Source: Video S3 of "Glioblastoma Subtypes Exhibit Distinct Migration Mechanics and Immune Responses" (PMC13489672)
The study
The authors compare tumour cells of two glioblastoma subtypes, proneural and mesenchymal, using mouse tumour models, patient-derived xenograft (PDX) lines, brain-slice imaging and computer simulations.

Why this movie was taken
It tests human PDX cells outside their original tumour. Dissociated cells were stained with the membrane dye DiO (green), plated on 300 µm slices of healthy mouse brain, left for about 4 h to enter the tissue, then filmed by confocal microscopy. Blood vessels are labelled with isolectin GS-IB4 (magenta). Six panels, one line each: top row, blue labels, proneural lines GBM64, GBM80 and GBM85; bottom row, red labels, mesenchymal lines GBM16, GBM39 and GBM44. Images are maximum projections of z-stacks, registered to correct for stage drift and tissue relaxation. One frame every 15 min; printed clock 0 to 960 min. Scale bars 100 µm.

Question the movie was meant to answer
How do the cells of each line move and what shapes do they take in brain tissue, does anything happen to nearby vessels, and do the two rows differ or not?

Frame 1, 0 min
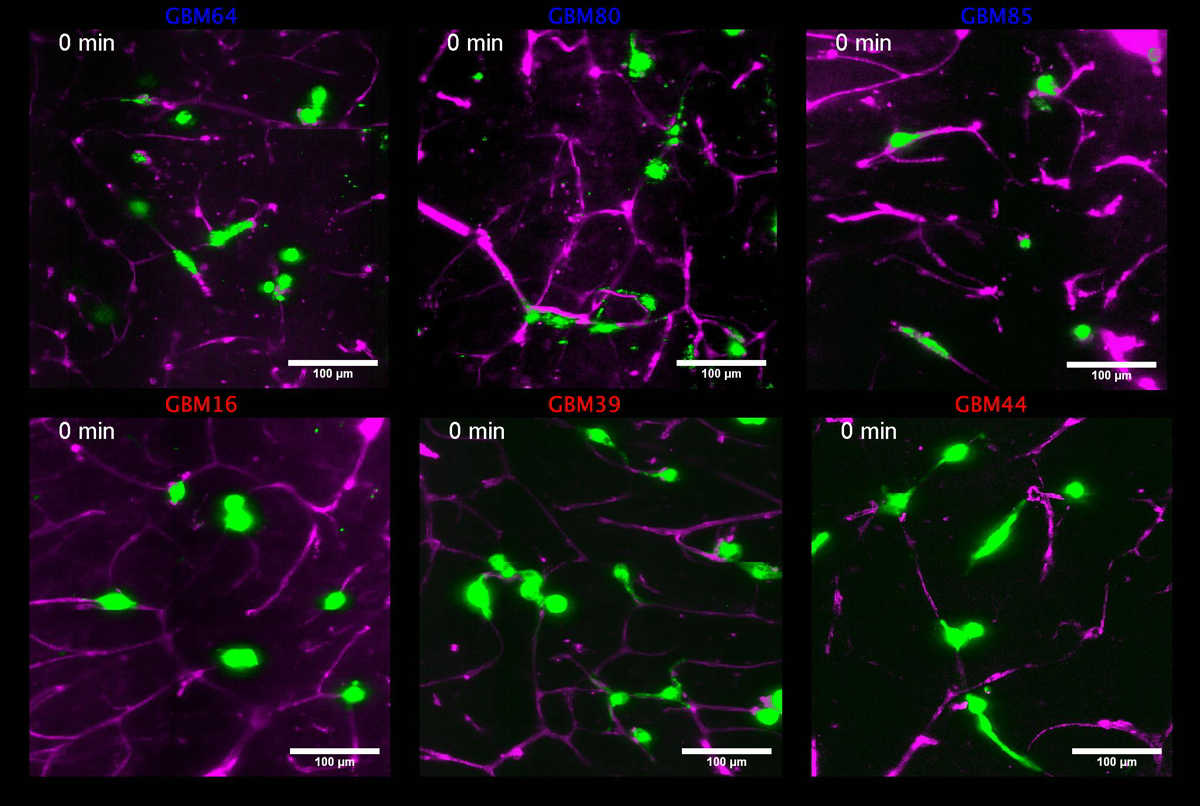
Human glioblastoma cells have been placed in a tissue they did not grow in: healthy mouse brain, with its capillary network and tightly packed neurons and glia. In other work, glioma cells spread by squeezing through this parenchyma or by crawling along vessels, where the basement membrane offers adhesive ligands for integrins and CD44. Actin protrusions grip this substrate while myosin pulls the cell body and its stiff nucleus forward. In similar slices, PDX lines that included GBM80, GBM85, GBM39 and GBM44 pulled vessels toward themselves (PMC11082118). The slice has no blood flow, so any vessel movement would probably come from cell forces or tissue relaxation. The experiment asks whether the two subtypes use these routes and forces differently.

About 4 h after plating, the cells of every line are at mixed stages of settling in. Some remain round or clumped, as in GBM64, GBM16 and GBM39, while others have polarised. GBM80 cells stretch along a vessel and a GBM85 spindle lies in line with one, suggesting early vessel guidance; GBM39 and GBM16 cells also extend processes along capillaries, and compact cells sit at vessel branch points in GBM85 and GBM16. In GBM44, one thick spindle points its narrow tip at a vessel loop, and a multipolar cell sits at a vessel end. Projection can make cells at different depths appear to touch vessels. Both rows contain vessel-associated cells, and one frame cannot show speed or pulling.

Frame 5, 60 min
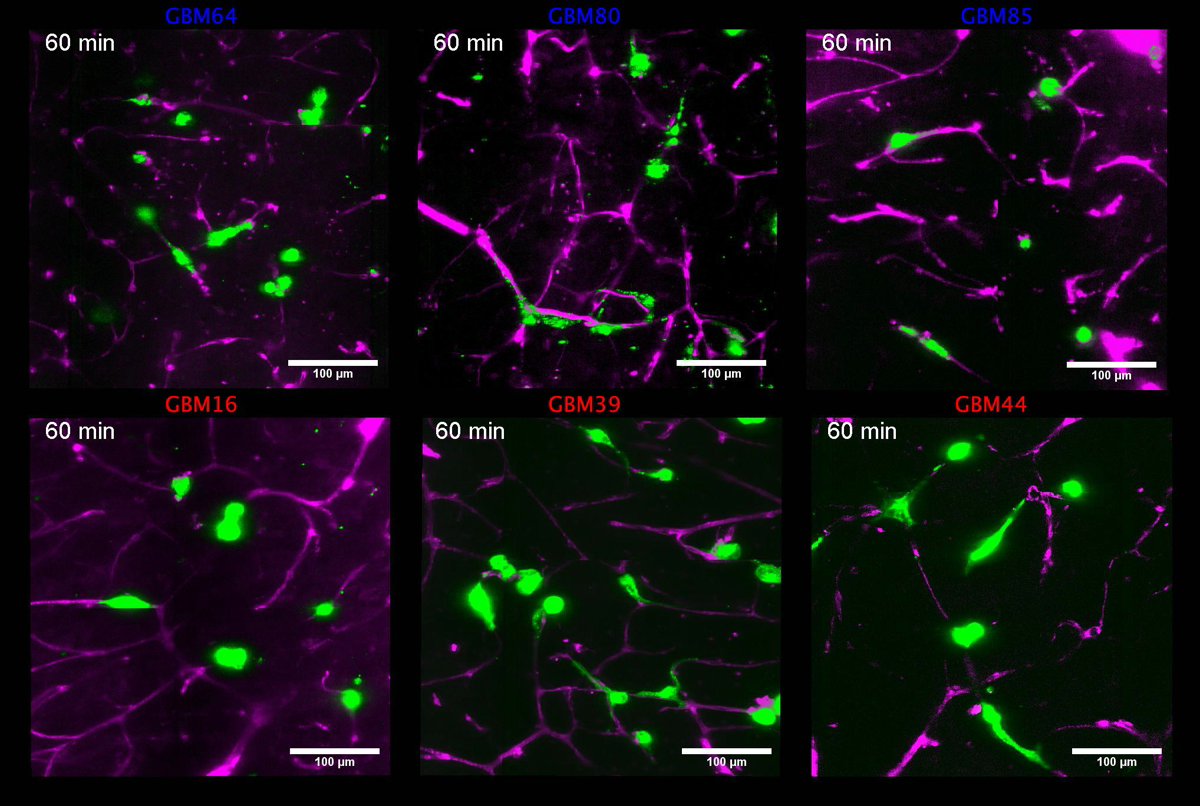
The cells that have settled are beginning to migrate, and in both rows vessels serve as tracks. In the proneural row, GBM80 membrane now spreads around the branch point and tens of micrometres up the thick vessel, while the GBM85 spindle's bulk shifts toward one end; GBM64 changes little. In the mesenchymal row, a GBM16 spindle advances about 13 µm along its capillary, a GBM39 cell lengthens a process along another, and the lower GBM44 spindle slides about 15 µm along its capillary.

Some mesenchymal cells also seem to be loading the vessels. An isolectin-bright knot at the rear of the lower GBM44 spindle moves about 17 µm with it, while a vessel nearby stays put. That local coupling fits a cell whose rear adhesions tow the vessel. The capillary branch beside one GBM16 cell stays extended to 45 min, then shortens to a small hook by 60, and in GBM44 a gap opens between the multipolar cell and the vessel it met. Adhesion plus contraction could recoil or detach these bloodless vessels, although tissue relaxation or movement out of the imaged depth could look similar. In the proneural row, the two vessel arms beside a round GBM85 cell only begin to shorten.

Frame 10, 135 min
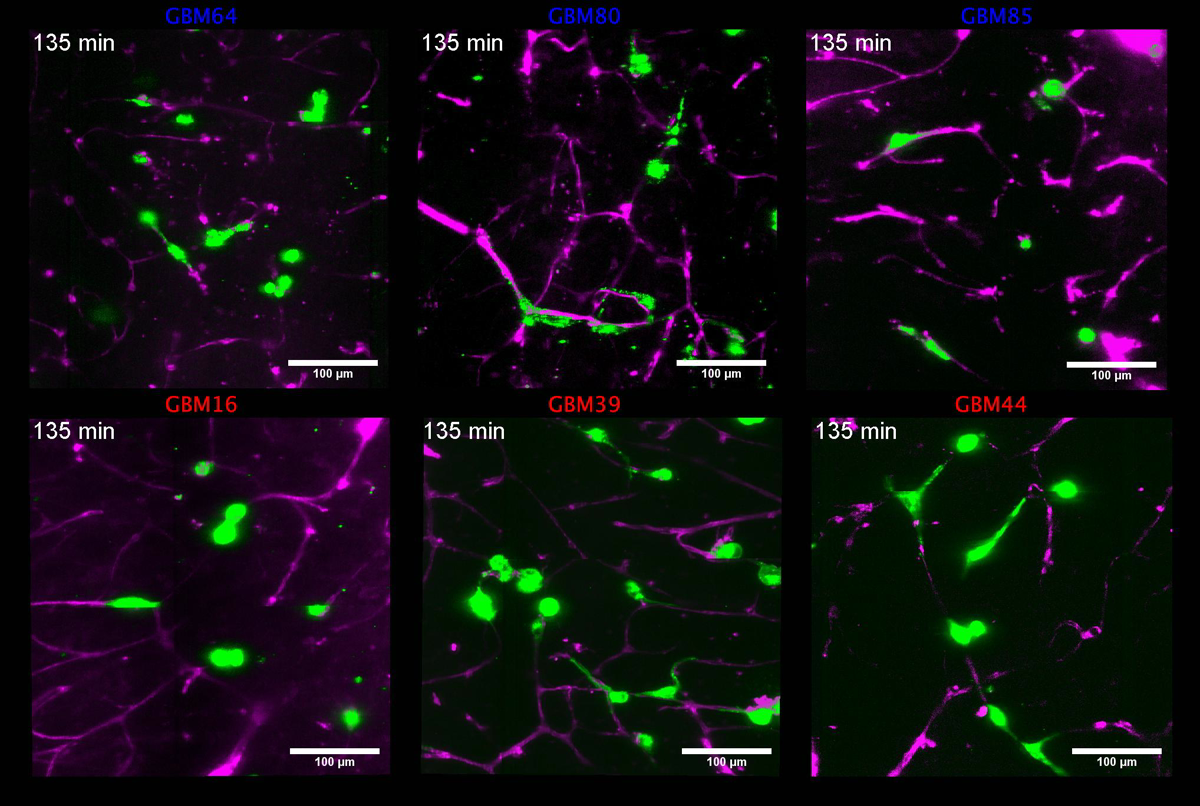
The mesenchymal cells are exploring mainly by remodelling protrusions, while the proneural cells largely hold position. The GBM44 multipolar cell keeps a compact star shape until about 90 min, then by 105 min sends one arm tens of micrometres along the capillary below it, while the arm already reaching toward a round neighbour thickens. This probably reflects actin-driven extension onto adhesive basement membrane. The lower GBM44 spindle becomes dumbbell-shaped as bulk appears at its forked far end, suggesting cytoplasm or a nucleus moving forward, or two cells separating.

One GBM16 cell moves about 30 µm, rounding and dimming as isolectin signal collects on it, and another crawls about 20 µm down a vessel after the hooked branch beside it disappears. The vessel-aligned spindle creeps only about 7 µm. A GBM39 cell draws in its rear along a capillary.

GBM64 cells shift slightly; GBM80 and GBM85 stay along vessels. Vessel movement continues slowly: the free tip of the capillary branch near the GBM16 pair draws back about 13 µm, and the GBM44 knot follows its cell another 8 µm. The GBM16 capillary also straightens, which early tissue relaxation could explain as well as pulling. Few cells are visible per line, so this is not yet a subtype difference.

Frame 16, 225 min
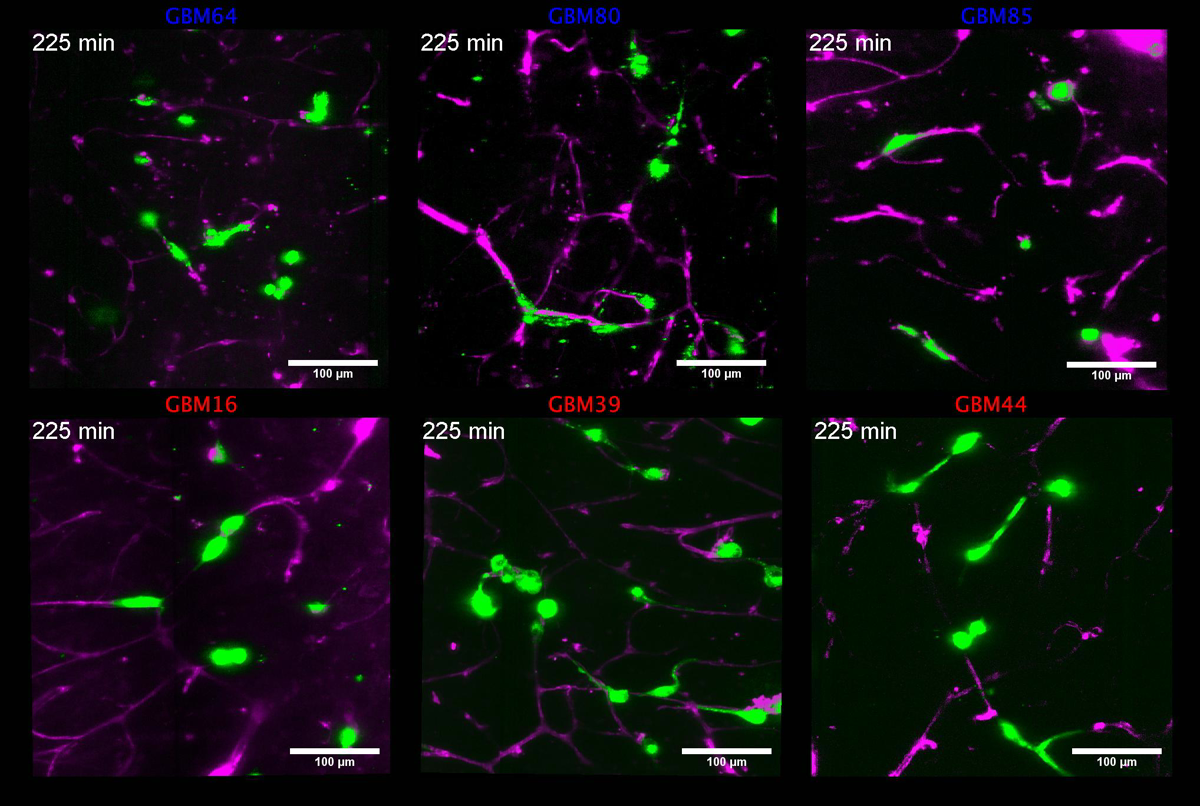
The mesenchymal cells now seem to be straining the vessels as well as following them. The two-lobed GBM16 pair changes from rounded to pear-shaped and lines up with a capillary end, as if adhesion and actomyosin tension had polarised it. That capillary then bows, a bright isolectin bead on it slides about 13 µm toward the pair, and its side branch curls, its free tip drawing back about 35 µm. Vessel moving toward the attached cells fits pulling, as reported in similar slices (PMC11082118), though local relaxation remains possible.

In GBM44, the multipolar cell withdraws its arm from the capillary and becomes bipolar toward its neighbour, which elongates in turn. The abandoned capillary turns knotted, and the vessel loop near the central spindle loses continuity, consistent with recoil after lost support. The rear of the lower GBM44 spindle starts to pull away from the knot it had been towing, which nearly stops. The capillary-aligned GBM16 spindle advances about 8 µm.

Vessel change is not confined to the mesenchymal row. The two vessel arms beside the round GBM85 cell lose over half their remaining signal while an isolectin rim builds around it, and a vessel knot beside an otherwise still GBM64 cell draws in against its edge. Both look like vessel gathered onto a cell that hardly travels. GBM80 membrane thins around its small vessel loop.

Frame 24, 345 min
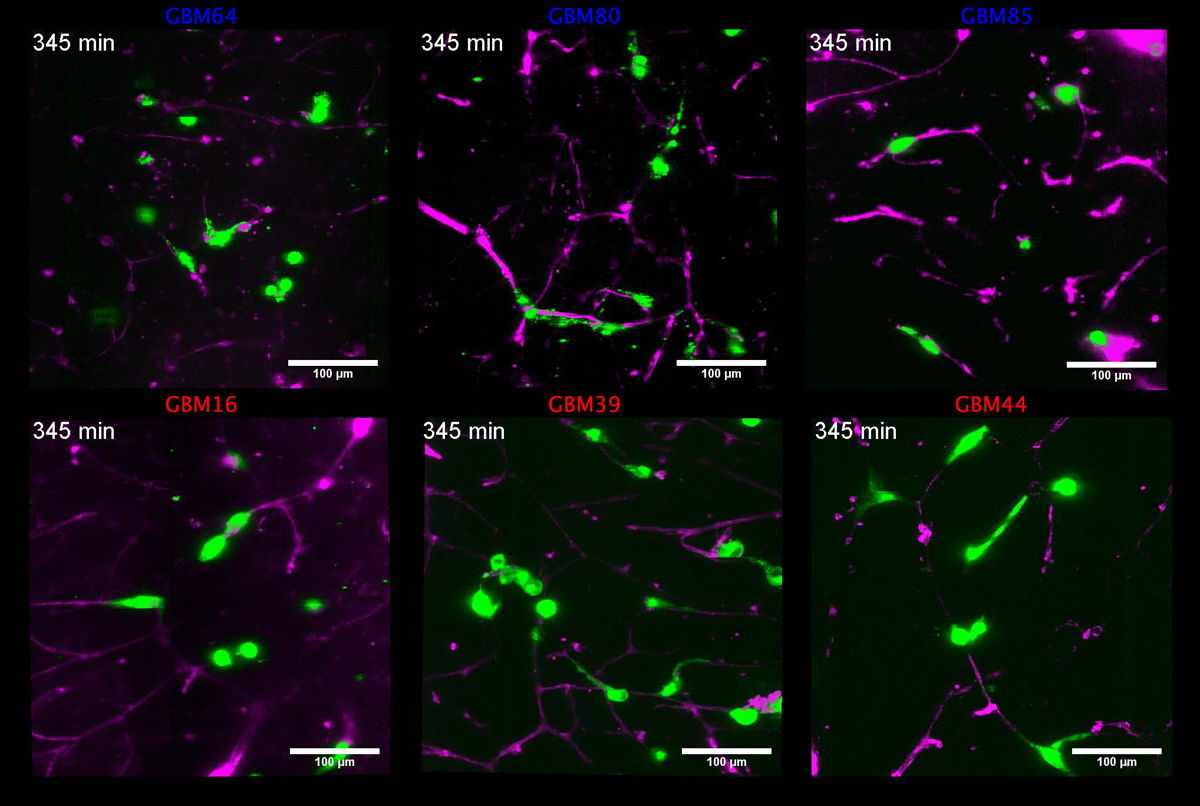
The cells now seem to be moving mainly by retraction and release. In GBM44, the bridge between the multipolar cell and its neighbour persists to 315 min but is gone by 330. The multipolar cell collapses into a dim, three-pointed fan and the neighbour becomes a compact spindle. Probably contractility overcame adhesion at the thinnest point, although late separation of sister cells is possible. A thin capillary appears along the lost bridge's course, so it may have been a hidden track rather than purely cell-to-cell contact.

The rear body of the lower GBM44 dumbbell moves along its connecting strand and joins the body at the fork by 285 min. It leaves behind the vessel knot that had followed it, as expected once rear adhesions let go. The two bodies may be two cells meeting, or one cell gathering itself. A GBM39 cell moves about 20 µm along a capillary, while the lower GBM16 doublet separates into two round cells.

The proneural cells retract too. GBM85 cells become compact on their vessels, exposing bare vessel on either side. A GBM64 cell shortens from about 58 to 44 µm as its long end thins, with isolectin signal gathered against it. GBM80 changes little. The mesenchymal lines look more dynamic here, but no new sustained vessel pulling is clear.

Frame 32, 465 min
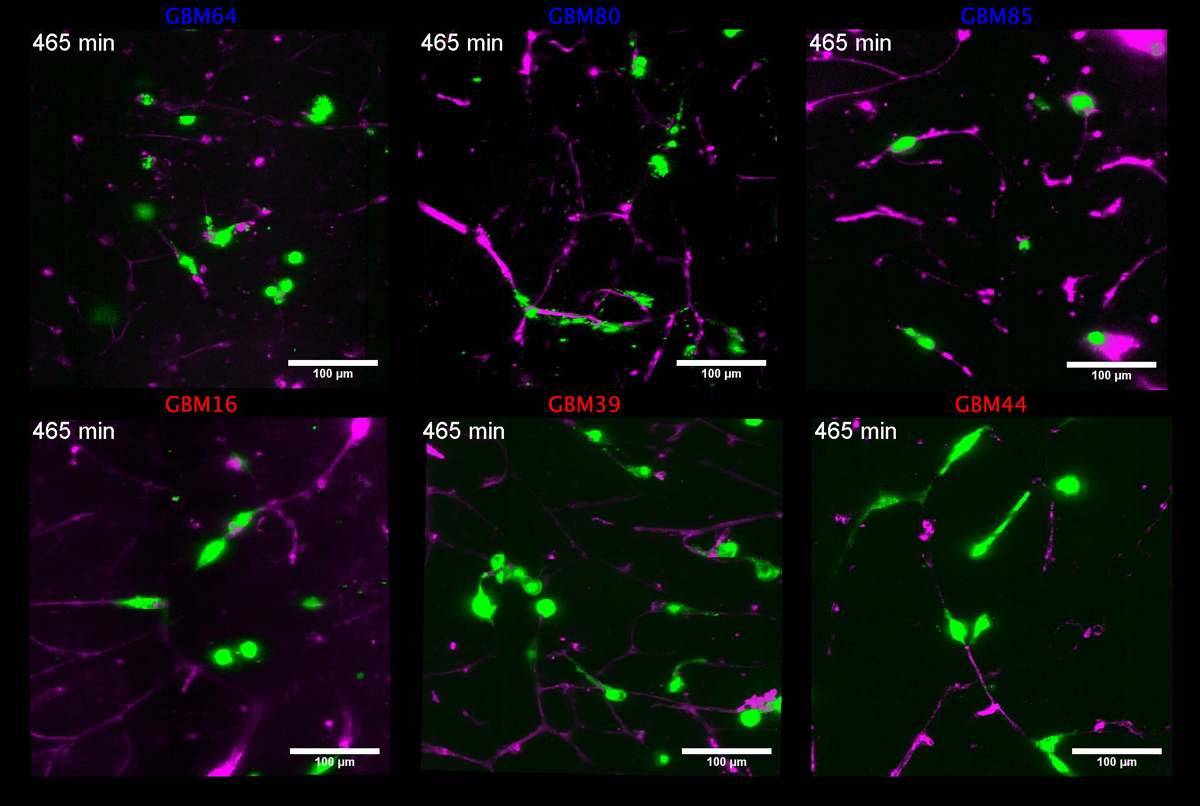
The mesenchymal cells are repolarising after their earlier retractions. In GBM44, the dim fan-shaped cell rebuilds a long process away from its neighbour while lengthening an arm toward the capillary junction. The neighbour also extends toward that junction, and by 465 min they nearly meet again. This favours the capillary as a shared track, with renewed actin protrusion stretching the cells along it. The GBM44 doublet parts, and by 465 min its cells turn pointed, one reaching up a thin capillary; adhesion has probably given them a front. The central spindle probes with a pointed tip, then blunts it without net travel.

One GBM39 cell follows its own leading process along a capillary for about 25 µm. The GBM16 capillary spindle, its body still, sends a faint process around the bend where its capillary turns, suggesting that it is testing the next stretch of track.

GBM80 barely moves, and the shortening GBM64 cell becomes more compact. The rounded GBM85 cell shifts about 20 µm along a vessel spur inside its isolectin-rich rim. Because that rim built up as the neighbouring vessel arms shortened, gathered vessel is its likelier source, though labelled microglia could look similar. Another GBM85 cell exposes beaded vessel.

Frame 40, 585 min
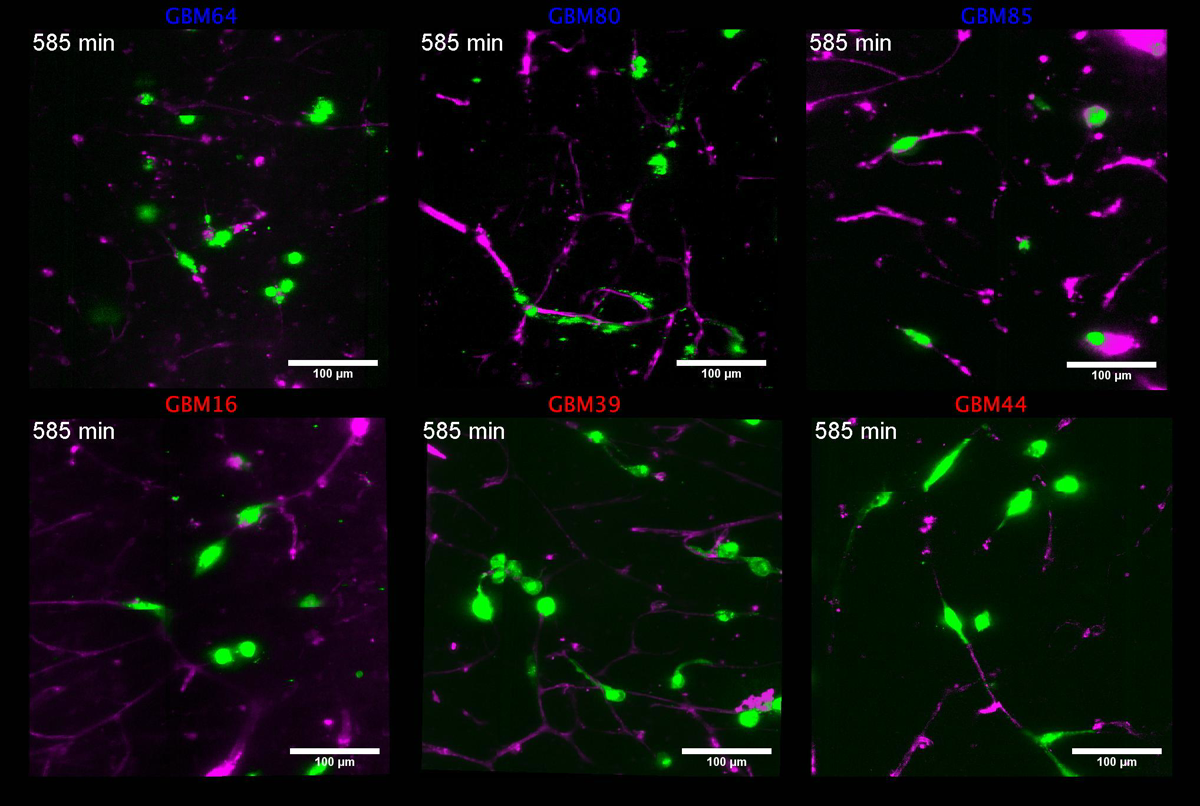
The migrating cells of GBM44 and GBM39 now separate forward reach from body transport. The central GBM44 spindle, which had probed without net travel, drives its bulk about 45 µm into its long process toward the vessel loop, mostly after 510 min. Its front barely advances, while a thin tail forms behind by 540. Probably the front stays anchored as actomyosin forces the nucleus and cytoplasm forward through tight parenchyma. A GBM39 cell shifts about 55 µm along its capillary behind a leading process, then rounds by 570.

The other GBM44 cells cycle through contact and release. The multipolar cell and its neighbour rejoin, then part again by 585, so their contact is reversible, which argues against late sister-cell separation. One cell of the lower pair rounds, then stretches both ways along its capillary, while another cell enters from outside the field. In GBM16, the capillary spindle shortens its rear as its front fills in around the bend.

The GBM64 cell that had been shortening is now nearly round, leaving a separate DiO-labelled piece on the vessel it had held, so it has retracted rather than migrated. GBM80 stays nearly static. The rounded GBM85 cell moves about 20 µm together with its isolectin-rich rim, suggesting attachment. No clear new vessel pulling appears.

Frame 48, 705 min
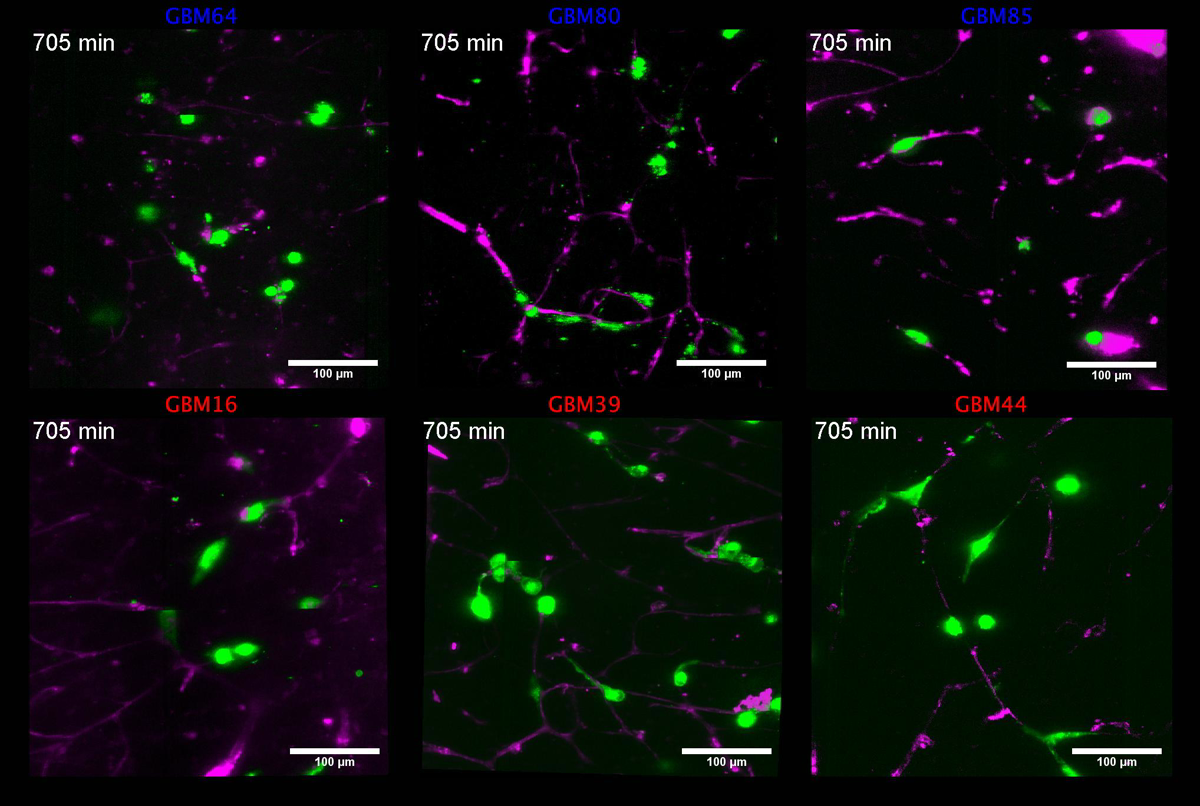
The mesenchymal cells are reversing and turning as often as they press on. The central GBM44 spindle drives its body about 65 µm back along the tail it had just formed, so its bulk returns to where it started before its last advance. A new process then grows beyond it, and a thin strand still ties its rear to the vessel loop. Probably the old rear kept its adhesions and became the front once the opposite end failed. The neighbour of the dim cell also backs along its capillary, about 45 µm, then branches by 690 min and touches the dim cell, probably choosing a new front at the junction. The cell that entered earlier fades as it moves inward, probably sinking out of the imaged depth. A GBM39 cell glides steadily about 50 µm along its capillary, showing that smooth movement also occurs.

Other cells let go. Both lower GBM44 cells round by 630 min, one detaching from its capillary. The GBM16 capillary spindle draws its rear off the straight stretch and rounds the bend onto the connecting vessel, about 30 µm in all, so it changes segment rather than losing its track. Its straight upper edge is an image-tile seam.

GBM64 and GBM80 remain nearly static. The rounded GBM85 cell has stopped and its DiO is fading while its isolectin rim persists, so cell decline or uptake by microglia are both possible.

